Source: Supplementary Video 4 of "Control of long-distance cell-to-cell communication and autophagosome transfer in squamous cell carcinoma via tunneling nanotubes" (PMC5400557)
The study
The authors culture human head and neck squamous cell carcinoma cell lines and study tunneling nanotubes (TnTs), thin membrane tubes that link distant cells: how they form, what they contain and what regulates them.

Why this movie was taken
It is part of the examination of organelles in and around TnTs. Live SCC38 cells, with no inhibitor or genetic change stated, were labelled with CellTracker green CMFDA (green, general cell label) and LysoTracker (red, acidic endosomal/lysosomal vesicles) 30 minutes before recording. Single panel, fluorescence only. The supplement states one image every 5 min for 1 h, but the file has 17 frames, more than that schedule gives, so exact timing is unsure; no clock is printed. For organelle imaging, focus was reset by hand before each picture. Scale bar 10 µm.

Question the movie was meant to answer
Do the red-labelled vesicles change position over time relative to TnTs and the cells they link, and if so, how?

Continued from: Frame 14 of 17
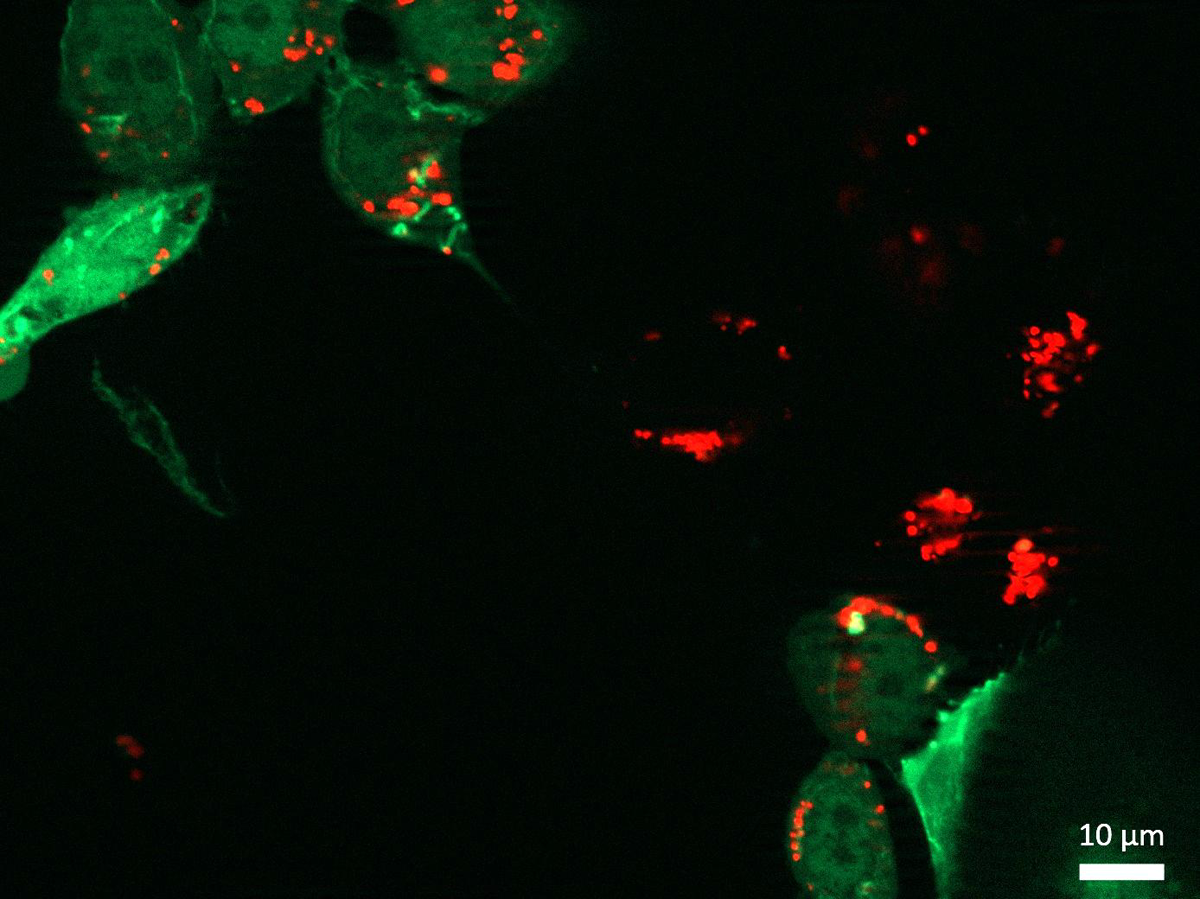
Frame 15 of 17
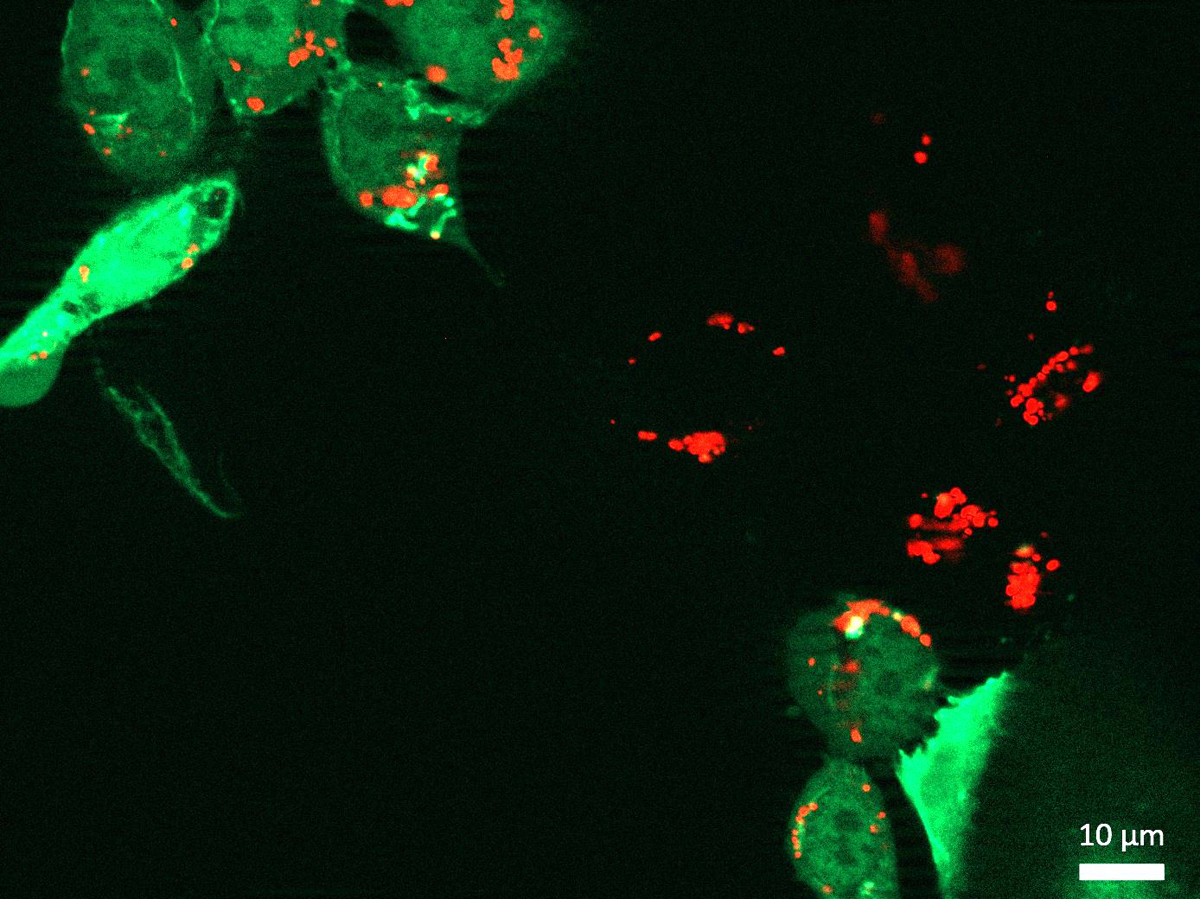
The acidic vesicle keeps edging inward at the tube's root rather than stalling. It shifts about 2.3 µm, of which the upper cell's own drift accounts for about 1 µm, leaving roughly 1–1.5 µm of real advance, only slightly less than in the previous steps. Its gap to the nearest clustered lysosomes shrinks from about 5.5 to 4.5 µm. It still sits at the tip of the same short CMFDA-bright rod, and the two move together, so vesicle and rod are probably one linked cargo or share one pull toward the cell centre. CMFDA now overlaps the vesicle more strongly, but the label is brighter across the field, so this is not evidence of fusion. Only a short stub of tube remains in view, so the far connection cannot be judged.

The spindle cell turns back: it shifts about 4 µm toward its upper neighbours, carrying its lysosomes and dark vacuole-like compartments with it, while its rear narrows to a stalk beside the rounded bleb-like body. Such coordinated movement suggests that its recent withdrawal was a pause or reversal within migration, not lasting detachment.

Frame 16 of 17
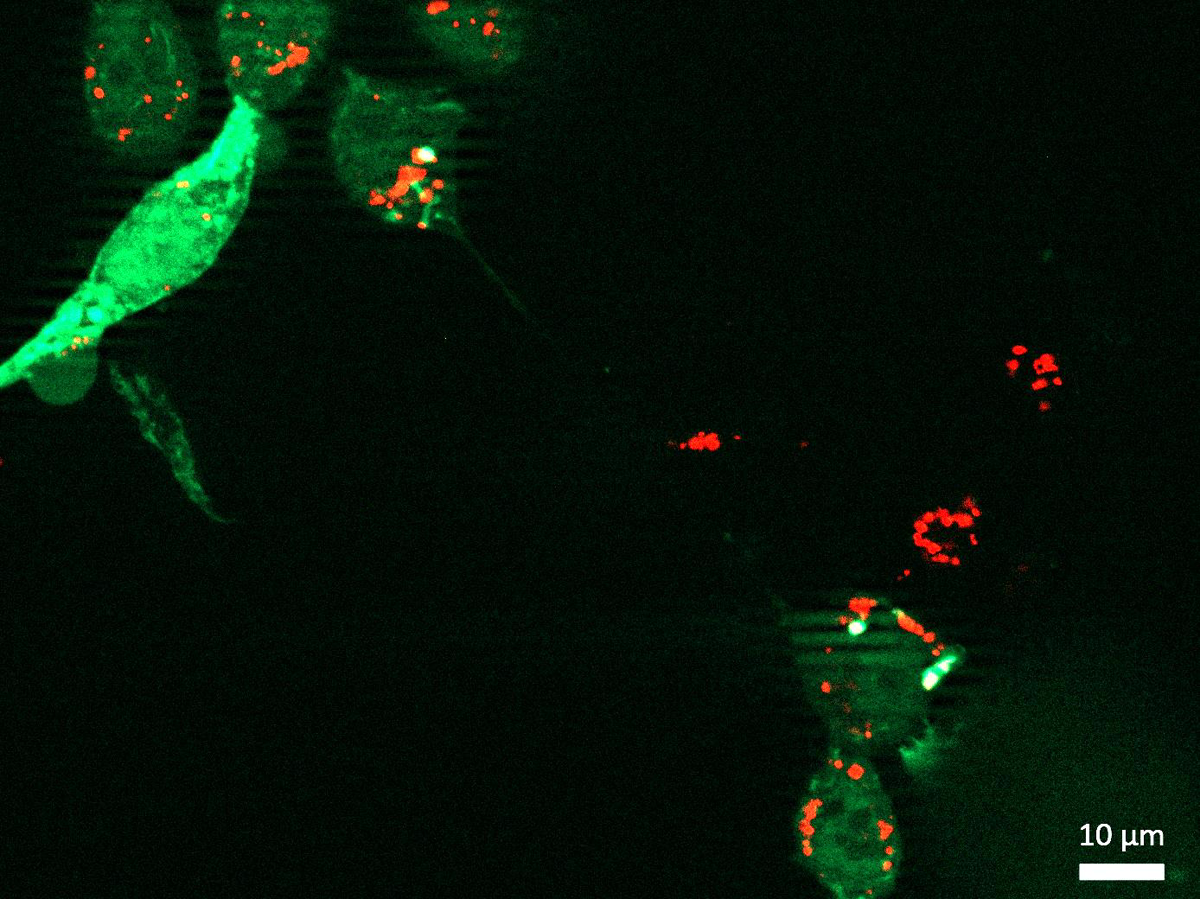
The acidic vesicle now seems to lie just inside the upper cell's margin rather than at the tube's root. It has moved about 2 µm inward at nearly the same pace as before, and its gap to the nearest clustered lysosomes has narrowed from roughly 4.5 to 3 µm. The same CMFDA-bright rod still carries it at its tip, which makes its identity fairly secure through the refocus and shows that the pair entered together. The cluster has also rearranged, so part of the narrowing may not be the vesicle's own travel, and fusion is still not shown.

The tunneling nanotube reappears as a straight process about 15 µm long, so its earlier shortening was mostly loss of focus, not retraction. It is faint now that the bright stretch has passed into the cell, though the focal shift also dims it. Faint CMFDA specks and a pointed corner on the round lower cell lie along its line, which hints that it still spans the gap.

The spindle cell's tip again reaches its upper neighbour, supporting renewed extension after its withdrawal, although the large focal shift that removes the flat lower cell and many lysosomes probably exaggerates this. Rounded, weakly labelled blebs sit beside both its rear and its tip.

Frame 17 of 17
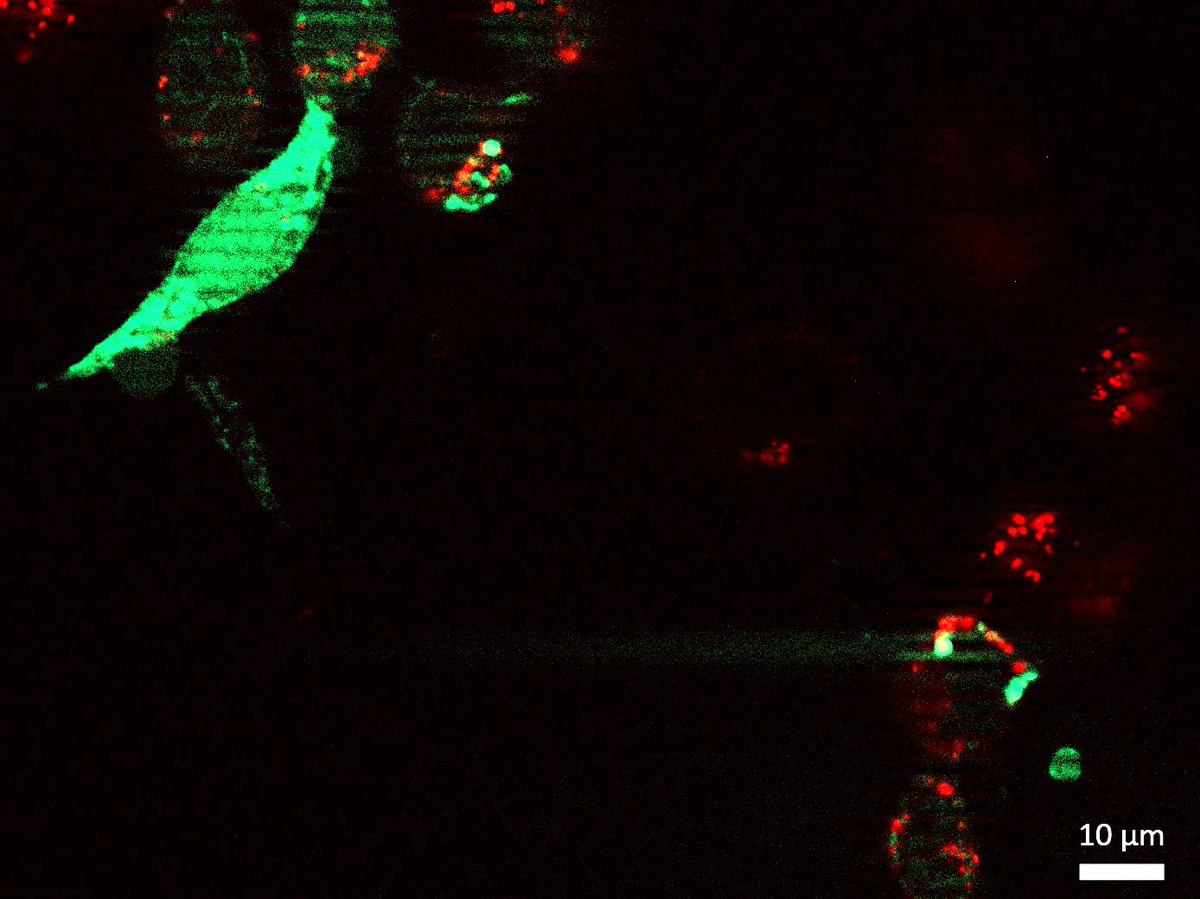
The vesicle's final fate stays open: no separate acidic spot can be followed at the upper cell's margin. It may have joined the lysosome cluster, left focus, or be hidden by the crescent of CMFDA-bright compartments now bordering the cluster. That crescent probably includes the rod that came in with the vesicle, though higher contrast exaggerates it. The tunneling nanotube is out of view, with the focal plane changed again, so its loss is not evidence of breakage.

Almost all cells move about 8–9 µm the same way, so the stage shifted; this is not migration. The spindle cell keeps contact with its upper neighbour, and its rear comes into view as a taper with a separate CMFDA speck beyond it, possibly a thin retraction fibre.

Overall, one acidic vesicle travelled roughly 33 µm along the tube and several micrometres more into the upper cell's margin, without clear reversal and in step with a CMFDA-bright stretch of the tube just ahead of it. This points to a linked cargo or inward movement of the tube's contents. Its cell of origin, what drives it, and any fusion remain unshown, so this is directed transport but not proven cell-to-cell transfer.

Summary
SCC38 carcinoma cells are linked by a tunneling nanotube about 50 µm long. Its CMFDA label widens smoothly into the lower cells' margin (frame 6) and into the upper cell (frame 7), so it is probably rooted in cells at both ends, but an open lumen was never shown. One acidic endosome or lysosome starts about 33 µm from the upper cell and moves toward it without clear reversal. At a nominal 5 min per frame, it covers about 14 µm by 30 min (frame 7) and another 13–14 µm by 50 min (frame 11). A CMFDA-bright stretch of the tube leads it by 2–3 µm throughout frames 1–11 and moves in step. At the root this bright material folds (frames 12–13) and becomes a rod with the vesicle at its tip (frames 14–16). The vesicle slows to about 2 µm per frame from frame 13 but keeps advancing, seems to lie just inside the cell margin at 75 min (frame 16), and cannot be followed at 80 min (frame 17). These times exceed the stated hour, so they are approximate. Most other lysosomes rearrange within their own cells, and refocusing exaggerates those changes. The spindle cell withdraws from its upper neighbour (frames 12–14), then extends back (frames 15–16).

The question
Partly answered. An acidic vesicle does change position relative to the tube and the upper cell: frames 1, 7 and 11 show steady approach, and frames 12–16 show arrival at the cell margin and probable entry. The nearly still side protrusion in early frames, and an upper cell that moved far less than the vesicle, rule out drift as the main cause. The vesicle moved together with CMFDA-bright material, so it was not travelling alone. It was already in or on the tube at the start, so its cell of origin is unknown, and fusion was not seen. This is one vesicle in one tube, so it shows directed transport, not proven cell-to-cell transfer or a general rule.

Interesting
First, the vesicle and the bright stretch of tube move as a unit at about 10 nm/s (0.6 µm/min), far below continuous motor runs. Actin retrograde flow along cell protrusions is reported at 1–5 µm/min [PMC2518865], and in this study's nanoparticle movie two spots in a SCC38 tube creep one way together at about 1.2–1.4 µm/min. Slow flow of the tube's contents, or motors hauling a composite cargo, could explain this. The shared movement is fairly certain, its cause is not. Imaging every second, with dynein or myosin inhibition, an actin label and photobleached marks on the tube, would separate them.

Second, CMFDA-bright compartments lie among the lysosomes of both the upper and the round lower cell from the first frame, and new bright rods gather at the upper cell's root as the tube's bright stretch enters (frames 11–16). The new rods probably came from the tube; they may be folded membrane or dye-holding organelles. Z-stacks with membrane, mitochondrial and LAMP1 markers would test this.

Third, several cells hold many acidic vesicles but almost no CMFDA throughout. They may differ in esterase activity, glutathione or dye efflux, which could matter for drug resistance. The difference is clear, its cause is a guess. Glutathione assays and efflux inhibitors, with z-stacks, would test it.

